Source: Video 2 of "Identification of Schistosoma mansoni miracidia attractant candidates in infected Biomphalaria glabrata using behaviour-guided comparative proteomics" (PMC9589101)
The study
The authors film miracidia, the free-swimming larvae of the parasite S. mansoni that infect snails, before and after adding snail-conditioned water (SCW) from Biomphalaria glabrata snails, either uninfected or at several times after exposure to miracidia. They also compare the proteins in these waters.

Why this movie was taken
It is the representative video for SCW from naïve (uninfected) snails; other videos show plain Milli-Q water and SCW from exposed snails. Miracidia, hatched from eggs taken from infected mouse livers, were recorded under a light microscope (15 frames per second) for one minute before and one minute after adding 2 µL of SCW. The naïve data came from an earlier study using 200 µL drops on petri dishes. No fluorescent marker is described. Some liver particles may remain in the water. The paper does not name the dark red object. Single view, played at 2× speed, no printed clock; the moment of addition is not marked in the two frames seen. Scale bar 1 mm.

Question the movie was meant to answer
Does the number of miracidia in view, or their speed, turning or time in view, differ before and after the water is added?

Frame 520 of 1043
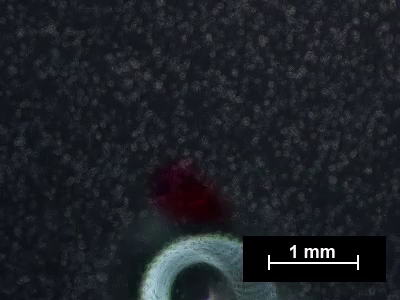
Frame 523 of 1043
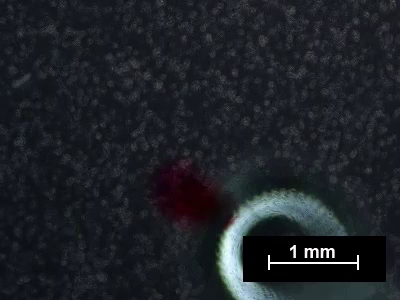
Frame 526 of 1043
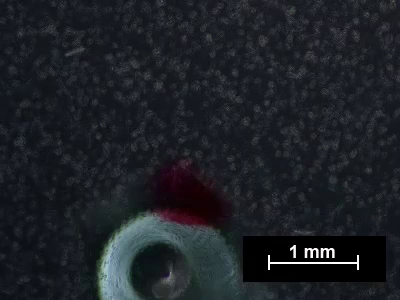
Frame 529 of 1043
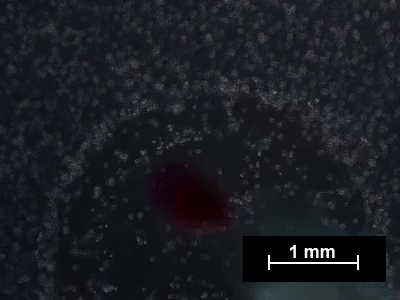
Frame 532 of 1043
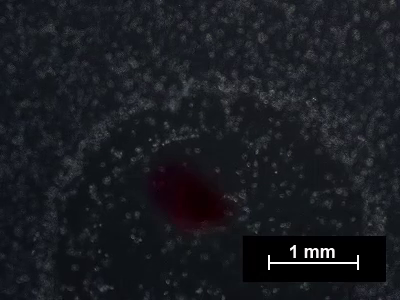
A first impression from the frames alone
The first followed larva changes behaviour at the drop boundary and lingers just outside it. The notes record a larva swimming to the rim on a steady heading, apparently going just inside, turning back within about half a second, following the rim and then swivelling on one spot just outside for about 6 s, with strides falling from about 0.5 to 0.1 mm per two frames. Another works along the upper rim. The place suggests a response to a change in concentration, and lingering outside suggests that cue had spread past the grain rim or that the altered state outlasts contact. Mechanical trapping by piled grains is an alternative.

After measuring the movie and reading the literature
Larva lingers just outside the snail-water drop
Just after snail-conditioned water is added, one parasite larva swims slightly past the edge of the cleared patch, turns back, and swivels on one spot just outside it for about six seconds, which looks like the already described "boundary reaction" to a snail scent, although the scent itself was not tracked.

The deciding test, a marker of the cue edge, is not available, and the swivel does not repeat in any of the five other movies opened. What follows concerns one larva clearly and a second less clearly.

Miracidia of Schistosoma mansoni swim fast and straight until they meet snail scent. When the drop of naive-snail water lands, it leaves a cleared dome with a grain rim. The first reader saw the first larva to reach that rim turn back and linger outside it.

The pixels confirm this. The larva arrives at about 2 mm/s, goes 0.3 mm inside the rim at frame 535, is outside again by 539, follows the rim, and from 549 to 599 (5.8 s) stays within 0.42 x 0.27 mm. Its speed falls to 0.39 mm/s and 58% of its turns exceed 90 degrees. It is 1 of 4 rim larvae that I followed. A second zigzags along the upper rim; a third crosses and keeps swimming; a fourth stays along and inside the rim. Two larvae at least 0.68 mm outside do not slow.

Before addition, 0 of 22 tracks stayed within 0.5 mm for more than 1.2 s. In the Milli-Q movie, which also has a grain rim, 0 of 14 tracks did after addition. These tracks were linked automatically, which can shorten stays. By eye, frames 533-601 of that control show no stationary larva. Grain texture at the lingering spot did not change with the drop, so piled grains explain it poorly.

Several results weigh against a cue effect. Plain water raised sharp turns from 0% to 11%, and one larva there was slow along the rim. Two tracks in Video 4 stayed 2.1 s before any addition. Turn-backs across a virtual rim occur before addition in 5 of 11 entries. In Video 6, with attractive water, a rim larva turned but stayed at most 1.4 s.

A boundary reaction to the cue remains the best reading, at about 65%. Cue spread past the rim and a lasting response cannot be told apart.

Figure 1B of the source paper plots this movie's tracks, with a tight red knot at the larva's spot; the passages I read do not describe it. PMC12704881 shows miracidia accumulating at the border of a snail-cue region and turning most when leaving it, and PMC6358113 describes rotation about the front end in mucus. The behaviour is known; only the detail of one larva is left, so interest is low.

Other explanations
1. Sticking or tethering to the floor or debris, about 10%. For: the small range. Against: it starts just after the reversal, and A is seen drifting back towards the rim by 595; no strand seen. Not tested directly.
2. Spontaneous looping or a slow larva, about 9%. For: Fig 1A shows looping tracks in Milli-Q, a slow larva is present in Video 1 and 2.1 s stays occur before addition in Video 4. Against: A arrived at about 2 mm/s and stays three times longer than any of these.
3. Mechanical trapping by piled grains, about 8%. For: grains near A shift as it moves. Against: A lingers outside the pile; grain texture there was unchanged by the drop (4.59 to 4.64) while the left rim rose (6.96 to 8.81); in Video 1 the rim did not stop larvae.
4. Leftover flow, or swimming up and down seen from above, about 8%. Flow was not measured; D and E swim straight nearby. Vertical motion cannot be excluded from one view.

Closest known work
PMC12704881 (passages read), the nearest: S. mansoni miracidia accumulate along the border of an SCW region and increase turning most when leaving it, the "boundary reaction" of older work. Same: species, cue type, border lingering, sharp turning on exit. Differs: dye-calibrated arenas and population statistics. Left as new: only one larva's half-second entry followed by a 6 s swivel beside a fresh 2 uL drop, a detail rather than a new behaviour.
PMC6358113 (passages read): cites turn-back responses to SCW and describes larvae confined to a mucus zone, with extension-contraction and rapid rotation about the anterior point. Differs: inside the zone, not outside a drop rim.
PMC9589101 (source, opened): whole-field averages for this assay.
PMC7369018 and PMC12648805 (bird schistosome and Fasciola miracidia): found by search, not opened.

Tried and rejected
Automatic tracking of this movie after addition: rejected, since detections rise to about 59 per frame as grains move; A and B were traced by eye.
Counting larvae that re-exit within 1.2 s of entering: it does not separate the conditions. A virtual rim before addition gives 5 of 11, and the real Milli-Q rim 2 of 8, so a turn-back alone is not evidence of the cue.
Comparing bright-field movies 3-5 at the rim: no grain rim exists, so only stays and turns were compared.
A and D being swapped: rejected, both are visible in frames 545-549.
Not done: a flow measurement, and a lingering count for the crowded later frames.

